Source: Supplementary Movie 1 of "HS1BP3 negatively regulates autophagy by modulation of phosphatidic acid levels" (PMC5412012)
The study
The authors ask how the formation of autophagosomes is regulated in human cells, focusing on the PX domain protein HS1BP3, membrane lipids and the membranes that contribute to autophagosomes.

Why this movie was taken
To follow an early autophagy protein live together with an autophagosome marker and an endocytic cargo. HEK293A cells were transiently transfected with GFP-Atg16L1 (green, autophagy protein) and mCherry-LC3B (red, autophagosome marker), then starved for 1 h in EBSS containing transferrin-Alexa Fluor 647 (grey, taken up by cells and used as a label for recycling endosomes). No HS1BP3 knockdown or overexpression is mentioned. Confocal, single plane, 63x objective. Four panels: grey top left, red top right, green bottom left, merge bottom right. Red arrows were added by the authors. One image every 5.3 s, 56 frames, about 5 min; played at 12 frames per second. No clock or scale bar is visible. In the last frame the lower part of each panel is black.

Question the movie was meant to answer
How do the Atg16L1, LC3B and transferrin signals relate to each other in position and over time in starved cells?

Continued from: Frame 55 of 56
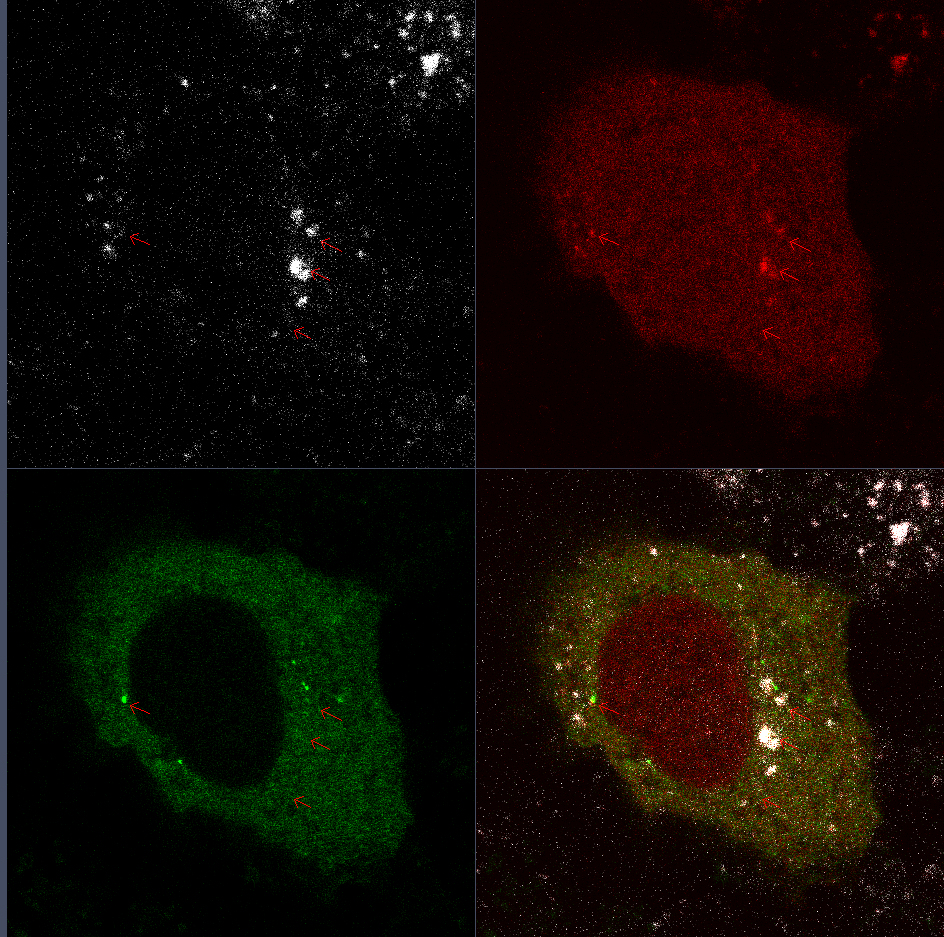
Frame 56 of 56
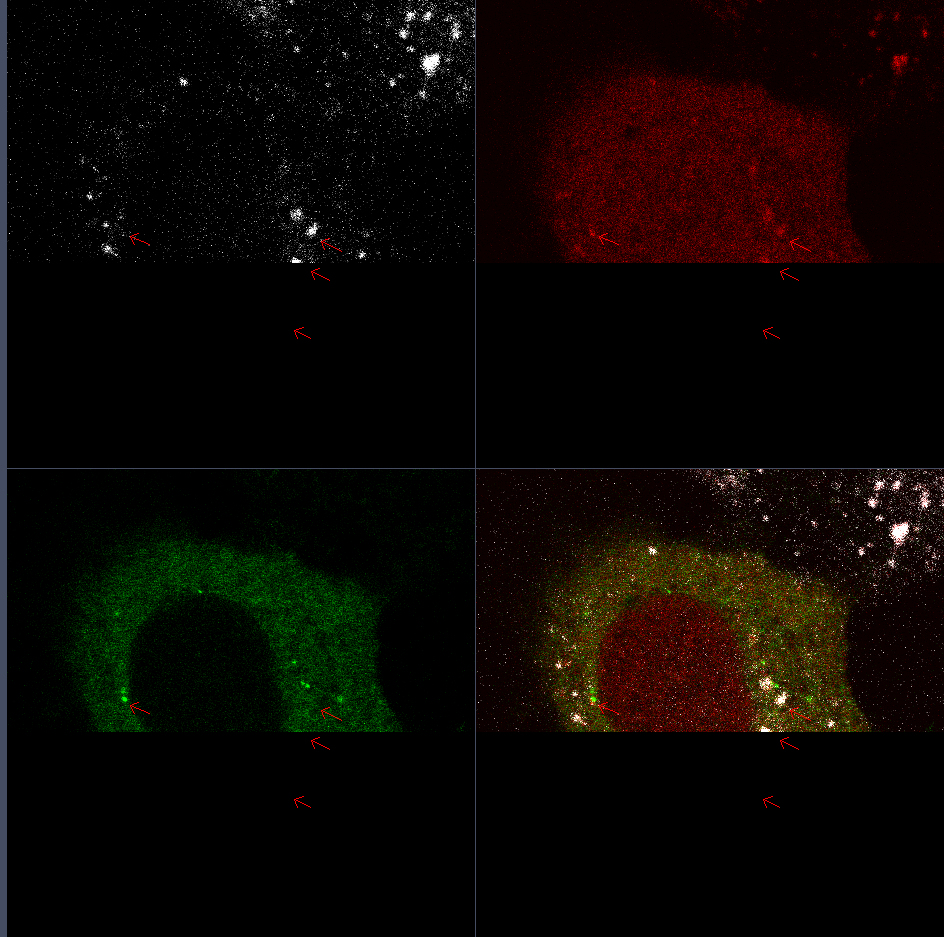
Atg16L1 keeps its main contacts over this last 5 s in the part of the cell still imaged; the scan stopped midway, so missing signal below is not loss by the cell. At the nuclear edge across from the main cluster, the lasting punctum remains, with a weaker Atg16L1 spot just above it. That could be an elongating membrane or a second carrier, and one image cannot decide. LC3B still lies at its lower side with little transferrin, as clear as before, so the early-phagophore candidate survives.

Between the two endosomes above the largest one, the Atg16L1 patch also persists, and now looks more like two adjoining puncta. A small punctum appears at the upper nuclear edge, close to a site that held Atg16L1 for most of the movie, so recruitment there or a carrier entering the plane are both possible.

Over five minutes, Atg16L1 repeatedly meets transferrin endosomes, sometimes for two to three minutes, but largely as neighbouring membranes rather than full overlap. LC3B joins Atg16L1 convincingly at only two places, both at the nuclear edge and both poor in transferrin, and cargo or membrane transfer is not shown.

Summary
In this starved cell, Atg16L1 exchanges between a large cytosolic pool and small membrane-associated puncta, about half of which keep their place over 37 s, while transferrin cargo sits in a fairly stable perinuclear cluster, probably recycling endosomes. Most puncta lie apart from transferrin, but some contacts last. One punctum paired with a small endosome below the cluster from about 27 s to 212 s. Another sat on the edge of the largest endosome from about 80 s, stayed as it became two-lobed (about 185 s), and faded at about 230 to 240 s while cargo remained bright. On the far side of the nucleus, a transferrin endosome drifted up to a waiting Atg16L1 site and touched it for over a minute. At the nuclear edge opposite the cluster, a punctum glided onto a transferrin endosome (about 150 to 175 s). Atg16L1 then built up there, transferrin was lost by about 212 s, and an LC3B spot joined from about 228 s to the end. A second transferrin-poor Atg16L1 site, at the lower nuclear edge, carried LC3B from about 80 to 190 s. LC3B otherwise stayed diffuse.

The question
The movie answers this partly. Atg16L1 and transferrin lie side by side or partly overlap, for seconds to about three minutes. Contact that outlasts a change in endosome shape, and directed movement ending in contact (frames 29–36), favour real association, but many puncta have no transferrin partner, and Atg16L1 can stay when cargo goes (frames 37–43) or leave while cargo stays (frames 44–50). The LC3B-channel spots on bright transferrin do not show LC3B there: untransfected neighbours give almost the same proportion of signal, and these spots do not bleach as the cytosolic LC3B does. LC3B is convincing at two Atg16L1 sites with little transferrin (frames 16–36 and 44–56). At one of them the order was transferrin, Atg16L1, loss of transferrin, then LC3B. This is a single example in one plane, and no membrane transfer is shown.

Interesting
1. Both LC3B-positive Atg16L1 sites lie at the nuclear edge. They could be phagophores on perinuclear ER, as omegasomes are in other work, or structures leaving recycling membranes: in other cells WIPI2 marks sites on RAB11A membranes that LC3 joins later, and stays about 5 min (PMC5896254). Coincidence is fairly certain, identity is not. Imaging with RAB11A, WIPI2 or DFCP1 and an ER marker, in volume for 15 minutes, would test this.

2. Atg16L1 leaves the largest endosome while its cargo remains (frames 44–50), so binding may depend on a changing lipid or protein patch. Confidence is moderate, because a small carrier could have left the plane. Fast volumetric imaging with a PI3P sensor, and photobleaching of single puncta, would separate exchange from departure.

3. The cell's outline in this plane shrinks by about 17% and its spiky margin smooths, while the nuclear section grows by 13–20%. The cell may be retracting and rounding under starvation or illumination, or the plane may be drifting upward, which would also make some puncta come and go. Confidence in the cause is low. Filming in volume with a fixed focus, with and without starvation, would help.

